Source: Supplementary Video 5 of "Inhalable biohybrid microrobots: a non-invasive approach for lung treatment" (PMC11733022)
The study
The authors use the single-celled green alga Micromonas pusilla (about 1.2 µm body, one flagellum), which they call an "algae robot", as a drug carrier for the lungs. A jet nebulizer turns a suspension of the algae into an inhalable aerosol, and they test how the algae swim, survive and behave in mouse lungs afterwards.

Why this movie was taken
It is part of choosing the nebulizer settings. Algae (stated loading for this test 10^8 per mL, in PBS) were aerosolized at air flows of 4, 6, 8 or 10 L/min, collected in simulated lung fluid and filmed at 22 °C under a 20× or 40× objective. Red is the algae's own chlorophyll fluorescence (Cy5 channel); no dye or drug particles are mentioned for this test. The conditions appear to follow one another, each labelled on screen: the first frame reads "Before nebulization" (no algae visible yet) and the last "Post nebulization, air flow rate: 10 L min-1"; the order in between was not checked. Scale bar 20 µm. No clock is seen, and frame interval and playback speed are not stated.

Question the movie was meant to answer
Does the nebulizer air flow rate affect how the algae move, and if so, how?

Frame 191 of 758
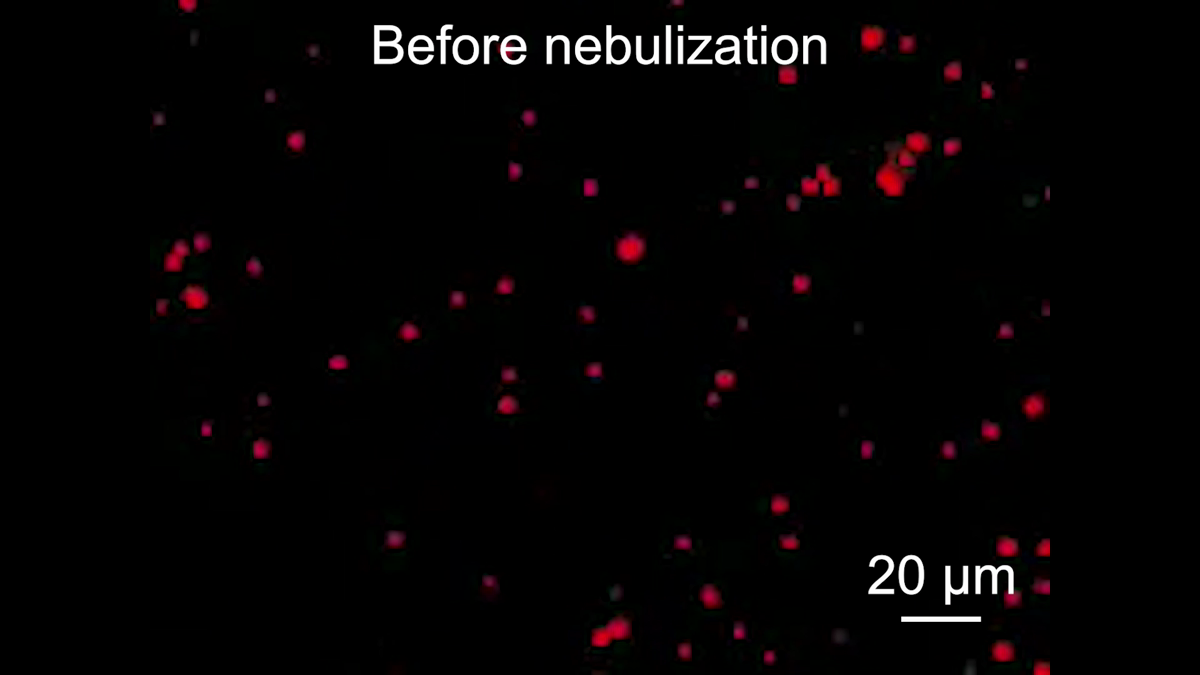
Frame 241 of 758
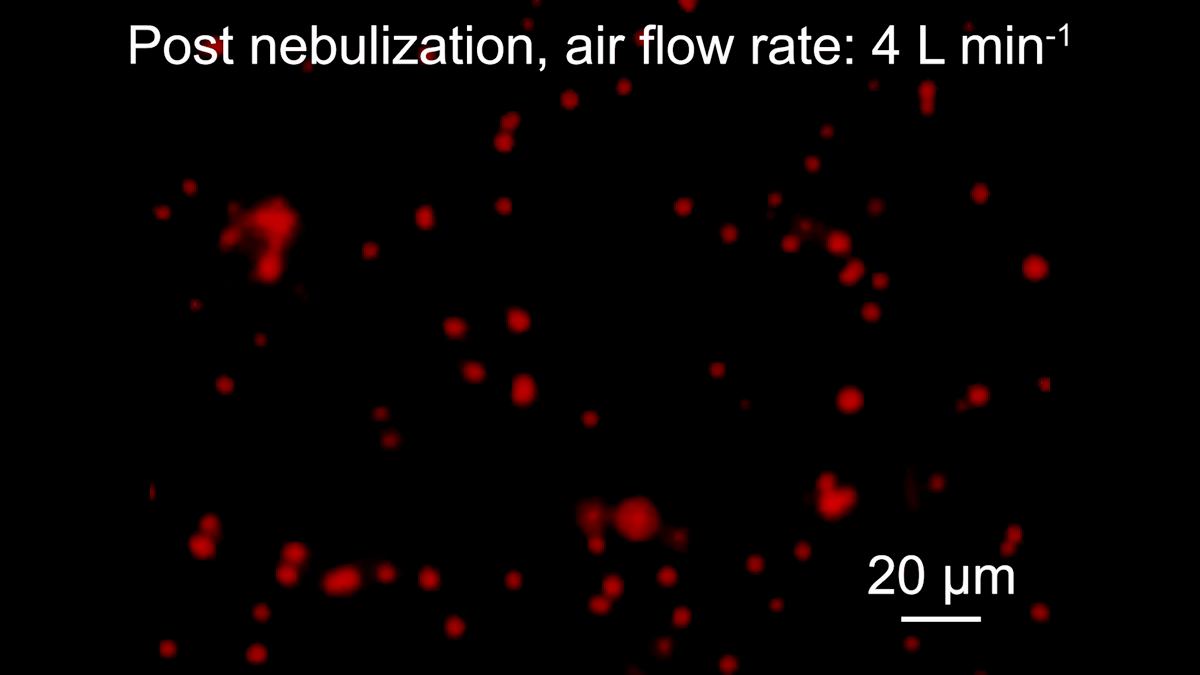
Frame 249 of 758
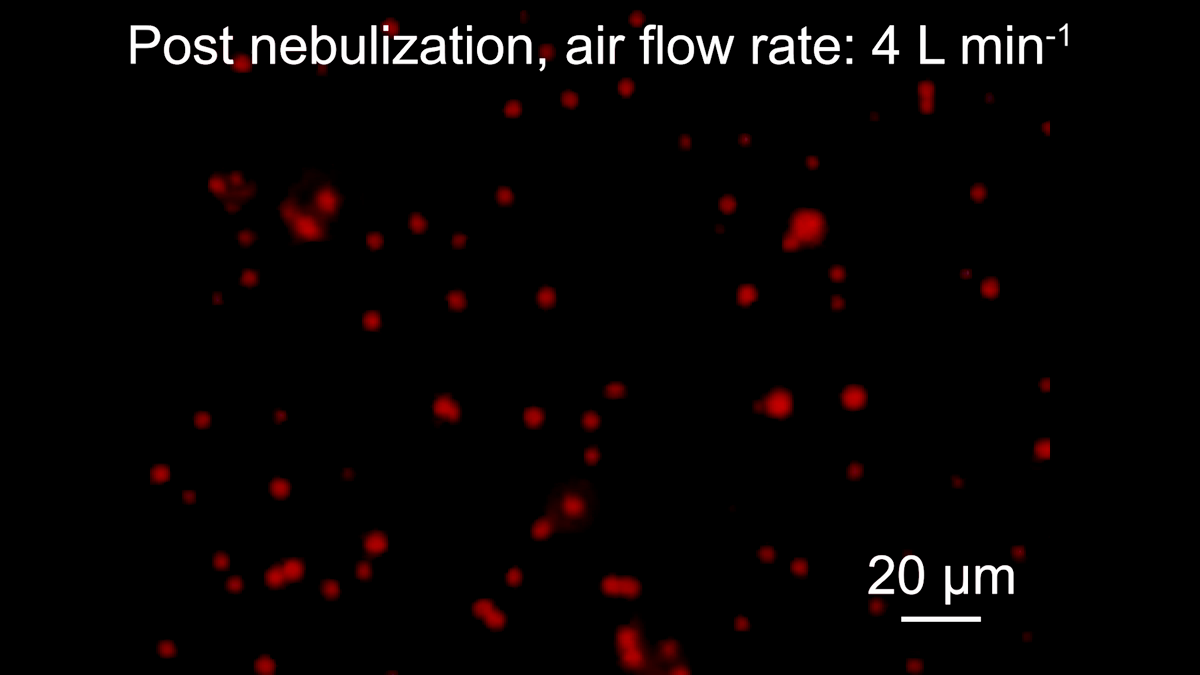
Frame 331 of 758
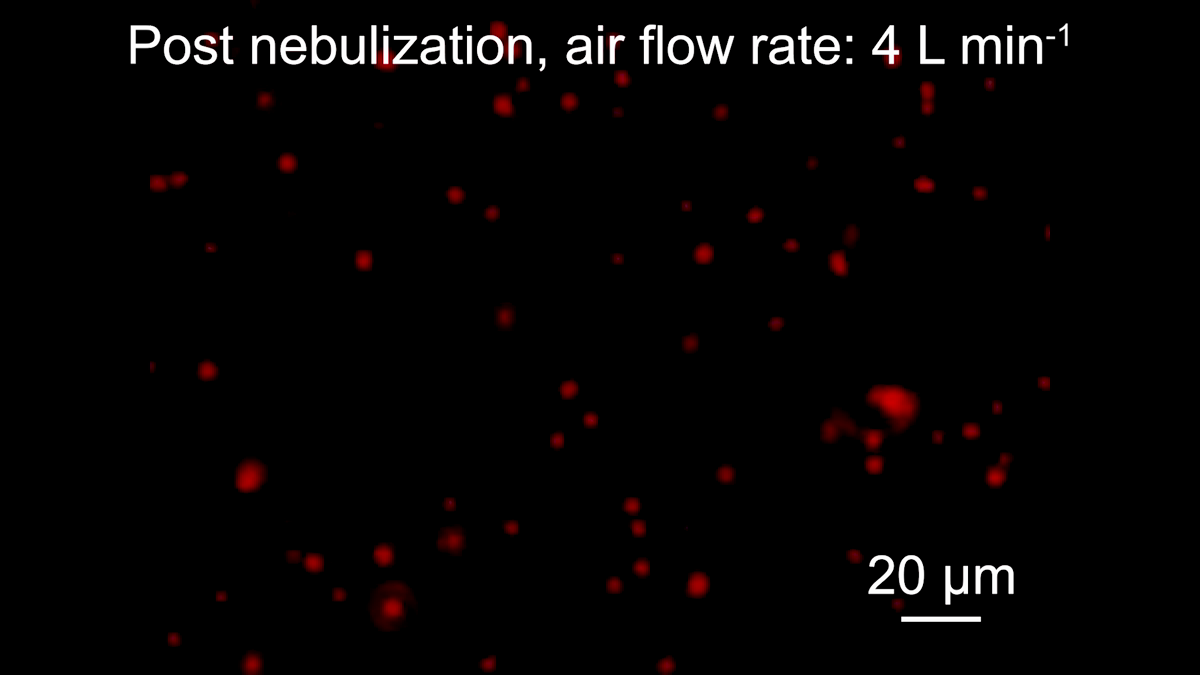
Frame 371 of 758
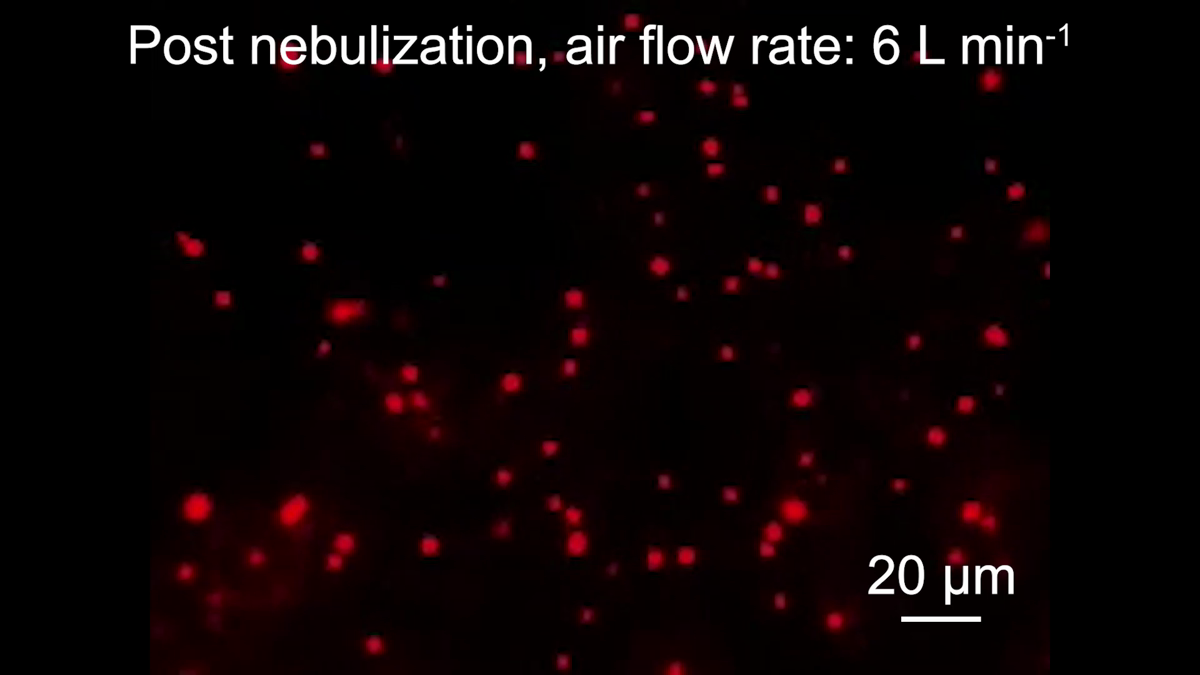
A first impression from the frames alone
Path shape switches in one step between 6 and 8 L/min: tight loops plus straight runs give way to broad arcs. Seen: the first three samples mix near-straight runs with loops of about 4 µm radius. At 8 and 10 L/min tight loops almost vanish, broad arcs dominate and steps per frame are about a fifth shorter, with little further change from 8 to 10. Playback rate could shorten steps but cannot change radius. Inference: this could be a shear threshold that alters flagella (for example a shortened hair point), but focal depth, batch, chamber or cell density could do the same. The notes' comparison with the study's loading movie, where broad arcs and slower swimmers also appear at higher densities, argues that air flow need not be the cause.

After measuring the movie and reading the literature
Algae's looping paths need no high air flow
The algae's paths do differ sharply between the recordings up to 6 L/min (tight loops plus straight runs) and those at 8 and 10 L/min (broad circles), but broad circles also appear in 5 recordings made without high air flow, so the one recording per flow rate cannot show that air flow caused the change.

Not tested first: no movie I opened repeats 8 or 10 L/min, changes only air flow, or shows flagella, so the cause stays open.

Micromonas swims with one flagellum, so a constant bias in its beat, or a nearby wall, bends its path into a circle. The first reader noticed that these circles change size between the 6 and 8 L/min recordings.

The pixels bear this out. I tracked the cells in all five clips. Before nebulization and at 4 and 6 L/min, about a third of swimming was in tight loops of 4-5 µm radius and 39-48% was nearly straight. At 8 and 10 L/min tight loops fell to 9% and circles of 10-11 µm made up about half. Tight tracks number 39 of 103 at 6 L/min and 2 of 42 at 8 L/min. Nearly every circle turns the same way on screen, as expected from one side of a wall or a fixed cell handedness (inference). A general one-fifth loss of speed is not seen: 6 L/min has shorter steps than 8 L/min, and only the straighter pieces shorten.

Air flow is not needed for the broad arcs. Across 13 distinct clips, 7 are of the broad type, and 5 of those had no high flow: two denser loadings nebulized at 4 L/min, two drug-coated samples at 37 °C, and algae in culture medium never nebulized. The baseline and 4 L/min clips are reused between Videos 4 and 5, so each flow rests on one recording. But these clips also differ in other ways, and within Video 5 the split does follow flow, three against two. A change to the flagella above 6 L/min is therefore unproven, not excluded.

What selects the state is unsettled. Fluid is one lead: unsheared algae loop tightly in lung fluid but rarely in PBS, and higher flow delivers twice the PBS. Yet only 5 of 11 clips nominally in lung fluid are of the tight type. Depth is another: the 4 and 6 L/min clips show defocused cells and the 8 L/min clip looks like one layer, though 10 L/min is less clear. Density alone fails, since the most crowded clip is broad.

The paper plots gradual declines in speed and motile fraction with flow and shows only gently bent example paths. I did not open the images of Fig. 1e and Supplementary Figs 11 and 31. Circling that depends on wall or fluid is known in bacteria and sperm; what is left is a description for Micromonas.

The deciding experiment: one culture in graded PBS-lung fluid mixtures at fixed height, then each flow with matched dilution and replicates.

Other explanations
1. Shear alters flagella above 6 L/min: about 15%. For: perfect 3 v 2 split in Video 5; motile ratio and viability fall with flow, and the authors suggest flagellar damage. Against: 5 broad-arc clips without high flow, 1 of them never nebulized; speed, motile ratio decline gradually in Fig. 2e,f. Untested: flagellum length after each flow.
2. Cell density alone: about 3%. For: 8 and 10 L have half the spots. Against: the densest clip (134 per frame) is broad and clips of 53 to 127 per frame can be tight. A within-Video-4 rise in density does go with broad arcs, opposite to Video 5.
3. Mislabelled magnification (20× v 40×): about 4%. For: both lenses were used and radius rises about 2.3-fold. Against: spot width unchanged, steps do not rise, near-straight runs also fall.
4. Playback or tracking artefact: under 2%. Playback cannot change radius; median turning is 0.35-0.76 rad per step, so not aliased; loops are plain in the drawn tracks. No simulated-track test was run.
5. Bleaching or light exposure: under 2%. Clip halves agree.

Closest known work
Nearest opened: PMC4438609 (opened, passages): in simulation, E. coli circles near walls with radius and handedness set by nanoscale wall slip, alterable by grafted polymer. Same: one-handed circling with condition-dependent radius. Differs: bacterium, simulation, wall known.
PMC8387022 (opened, passages): bovine sperm switch from progressive to circular paths when viscosity or viscoelasticity suppresses rolling. Same: eukaryotic swimmer with one flagellum, fluid-dependent looping. Differs: sperm, fluid controlled.
PMC11733022 (source, opened): speed, motile ratio and viability v flow; no path shape found.
PMC4354980, PMC5155295 (abstracts only): circular and progressive sperm paths; trajectory classes of Pseudomonas by speed and curvature.
Left as new: only the description that Micromonas recordings fall into tight-loop and broad-arc types, in 13 clips of one paper. Searches found no open paper measuring Micromonas path curvature; they cover only the open part of PubMed Central.

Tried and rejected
Time trend or bleaching (halves broadly agree). Repeated footage inside Video 5 (best distant self-match 0.48, within the 8 L clip where cells are slow or stuck). Other curvature windows and speed cut-offs (same main split, weaker for 10 L). Spot width as a magnification check (unchanged). Jitter of non-motile cells as a frame-rate clock (n=8-15 per clip, too noisy). Straight-to-tight switches as a test of wall arrival: 5 straight-to-tight v 0 reverse among 43 long tracks at 6 L, but 0-3 each way elsewhere, so inconclusive. Video 1 uses its own scale bar (about 99 px, read by eye); raw pixel radii give the same split (48, 53, 16 px). Video 8 air flow is inferred from the paper's optimized setting, not stated on screen.

